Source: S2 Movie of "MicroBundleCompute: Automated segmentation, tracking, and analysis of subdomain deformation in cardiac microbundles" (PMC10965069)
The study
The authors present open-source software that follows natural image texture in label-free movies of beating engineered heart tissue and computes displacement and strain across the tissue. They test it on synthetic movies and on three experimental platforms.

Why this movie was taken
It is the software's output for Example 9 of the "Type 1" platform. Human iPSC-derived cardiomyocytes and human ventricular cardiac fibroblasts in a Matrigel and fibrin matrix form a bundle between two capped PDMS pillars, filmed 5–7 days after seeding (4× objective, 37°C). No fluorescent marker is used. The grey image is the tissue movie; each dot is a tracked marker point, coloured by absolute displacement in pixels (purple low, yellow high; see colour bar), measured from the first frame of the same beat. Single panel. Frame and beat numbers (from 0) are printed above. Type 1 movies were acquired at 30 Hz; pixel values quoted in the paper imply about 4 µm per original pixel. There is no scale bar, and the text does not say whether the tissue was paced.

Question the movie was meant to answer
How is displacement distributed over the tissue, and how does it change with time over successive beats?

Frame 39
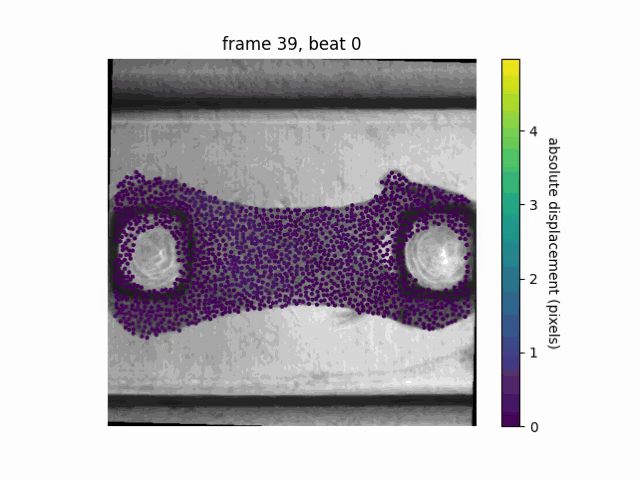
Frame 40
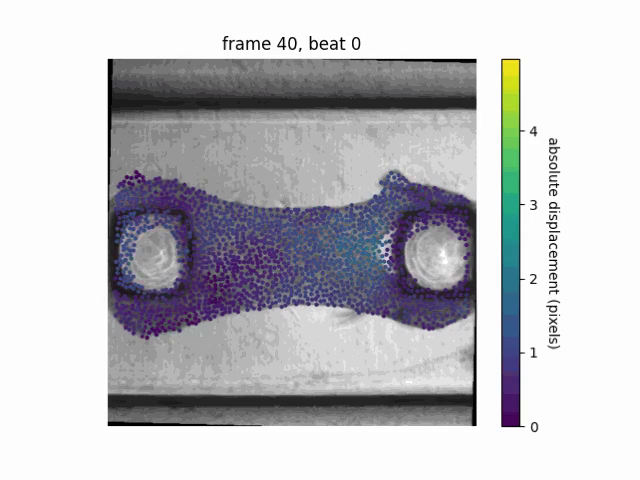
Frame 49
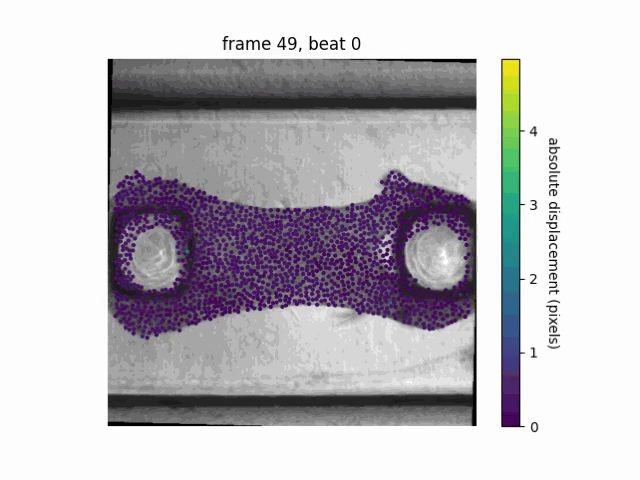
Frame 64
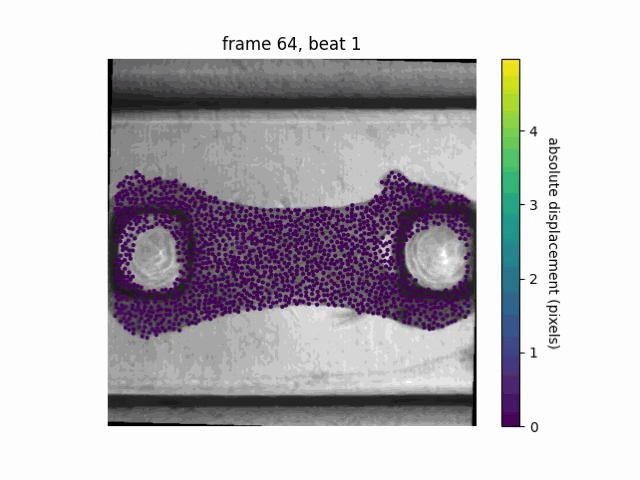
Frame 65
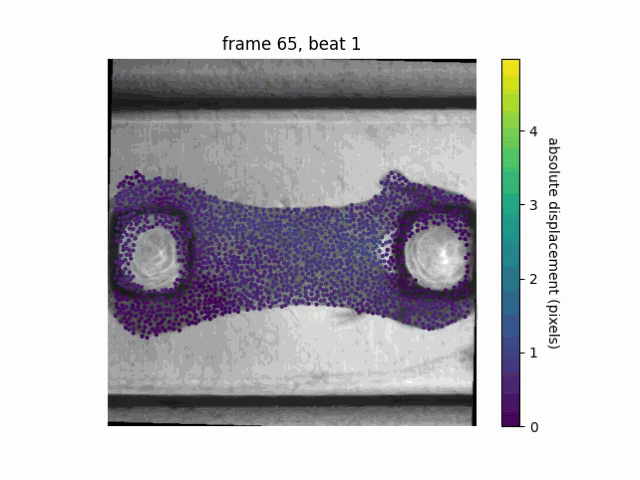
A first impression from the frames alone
The muscle first slides toward the anchor that later bends most, before that anchor moves. In three beats the onset frame shows the whole shaft shifted about 0.2-0.3 pixel (1 µm) away from the gap while both pillar regions stay near zero. About one frame later the shaft beside the opposite pillar has reversed toward mid-shaft. In quasi-static force balance the softer or more heavily bent anchor should yield from the start, so an early shift toward it with no bending is unexpected. My guesses are: first shortening lies in tissue beside that pillar and the compliant flanks stretch at the gap end; the pillar head is damped; or slack at the gap end is taken up first. The free edge alone may not explain why the far pillar waits. The shift is small and was caught in only one frame per beat.

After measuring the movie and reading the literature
Heart muscle strip slides before its anchors bend
At the start of each beat, in two of three lab-grown heart muscle strips measured, part of the strip seems to shorten first and drags the rest a micron or so sideways, roughly 20 ms (interpolated) before the posts holding it bend appreciably.

What cannot be tested comes first: there is no voltage or calcium signal, and frames are 33 ms apart, so the cause of what follows is inferred and every lag is interpolated.

A heart muscle strip between two posts should pull both inward. The first reader saw the shaft slide first toward the left post, the one that later bends most, before either post moved.

The slide is real. In 3 of 6 beats an early frame shows the right-centre shaft displaced left by 0.14-0.21 px (under 1 um) in the dot movie and 0.20-0.36 px without dots. The right head has moved 0.01 px or less; the left head 0.00-0.07 px, so it has barely begun in two of the three. Fixed background stays within about 0.03 px. The other three beats were sampled later. In 6 of 6 the shaft reaches a tenth of its peak before either post, by about 20-25 ms on average.

Left-centre tissue shortens before right-centre tissue in 6 of 6 beats in both renderings, but the lag is 3-20 ms with dots and 3-39 ms without, so only the order is firm. The end holding the gap is stretched by 0.46-0.67 px in 6 of 6 beats, most strongly when the right post is only 12-62% bent. Against a pure timing account, dot-free tracking leaves 0.14-0.27 px of that stretch when the post is almost fully bent.

The posts are not odd. Their heads rise together at a ratio of 0.46-0.48 once measurable, which I read as one shared tension. Early shortening is absorbed by tissue not yet contracting. The reader's first guess, early shortening beside that post with stretch at the gap end, is therefore favoured; uneven strength under synchronous activation remains a serious rival. Damping or slack alone explains less.

Generality is limited. In Example 10 the shaft slides the other way in 7 of 7 beats, by 0.37-0.44 px while both posts have moved 0.09 px or less in 6 of 7; its posts bend about equally. So heading for the post that later bends most is not a rule. In Type 2 Example 3, posts and tissue move inward together in the 2 beats tracked, so the measurement can report absence.

The source paper notes lack of synchrony and unequal post deflection, and its Fig 6 shows unremarked onset stretch. Nearest is PMC9911700, where light-triggered contraction of half a microtissue stretches the other half. What is new is the unprompted version in beating cardiac bundles. I rate it a new case of a known kind.

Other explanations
1. Synchronous activation with uneven strength or stiffness (about 25%). FOR: peak strain is uneven; part of the gap-end stretch persists at full bend. AGAINST: one common time course should give largest stretch at largest tension; the peak comes at 12-62% of right-post bend, and segment order is the same in 6 of 6 beats.
2. Post-head damping or drag (about 4%). FOR: heads lag the shaft. AGAINST: it cannot alone move the whole shaft one way; left tissue lags its post while right tissue leads its post; Type 2 posts move with the tissue (different posts).
3. Slack at the gap end taken up first (about 3%, or a contributor). FOR: that end lengthens and keeps some stretch. AGAINST: most of the lengthening reverses while tension is rising.
4. Slide heads for the post that later bends most. Not a rule: Example 10 posts bend about equally.
5. Drift or tracking artefact. Excluded for the slide itself: background is still and the dot-free movie agrees.

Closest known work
Nearest opened: PMC9911700 (passages): light-triggered contraction of the left half of a fibroblast microtissue between cantilevers compresses that half and stretches the other, balanced by stretch plus cantilever deflection. Same: segment-first shortening stretches the rest. Differs: imposed, non-cardiac, tens of seconds. Left as new: the same pattern appearing unprompted in beating cardiac bundles, ahead of post bending. PMC13492994 (opened, passages): same software lineage, 670 fibroTUG cardiac bundles, asynchrony and coordination metrics. Differs: other platform; no shaft slide before post bending found in passages read. PMC10716988 (abstract only): early-activated heart wall shortens early, then rebound-stretches. PMC4512705 (abstract only): electrical asynchrony gives mechanical heterogeneity. PMC10965069 is the source (opened).

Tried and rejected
Small windows in the strain movie failed where overlay dots and grid sit (jumps to 11 px); replaced by masked 40 px windows. Left-head tracking in the dot movie oscillated; dot-free movie used. Dot-movie windows in Example 10 lose lock past about 0.6 px; only onset frames used. Type 2 Example 3: of the automatic onset list only frames 13 and 227 were true beats in the output seen, and tracking past about 2.5 px was unreliable. Dropped after the second check: a precise 8-12 ms segment lag and full recovery of the gap-end stretch, because dot-free tracking disagreed. No conduction speed is claimed. Colour decoding, S8 and Type 3 movies were not measured.

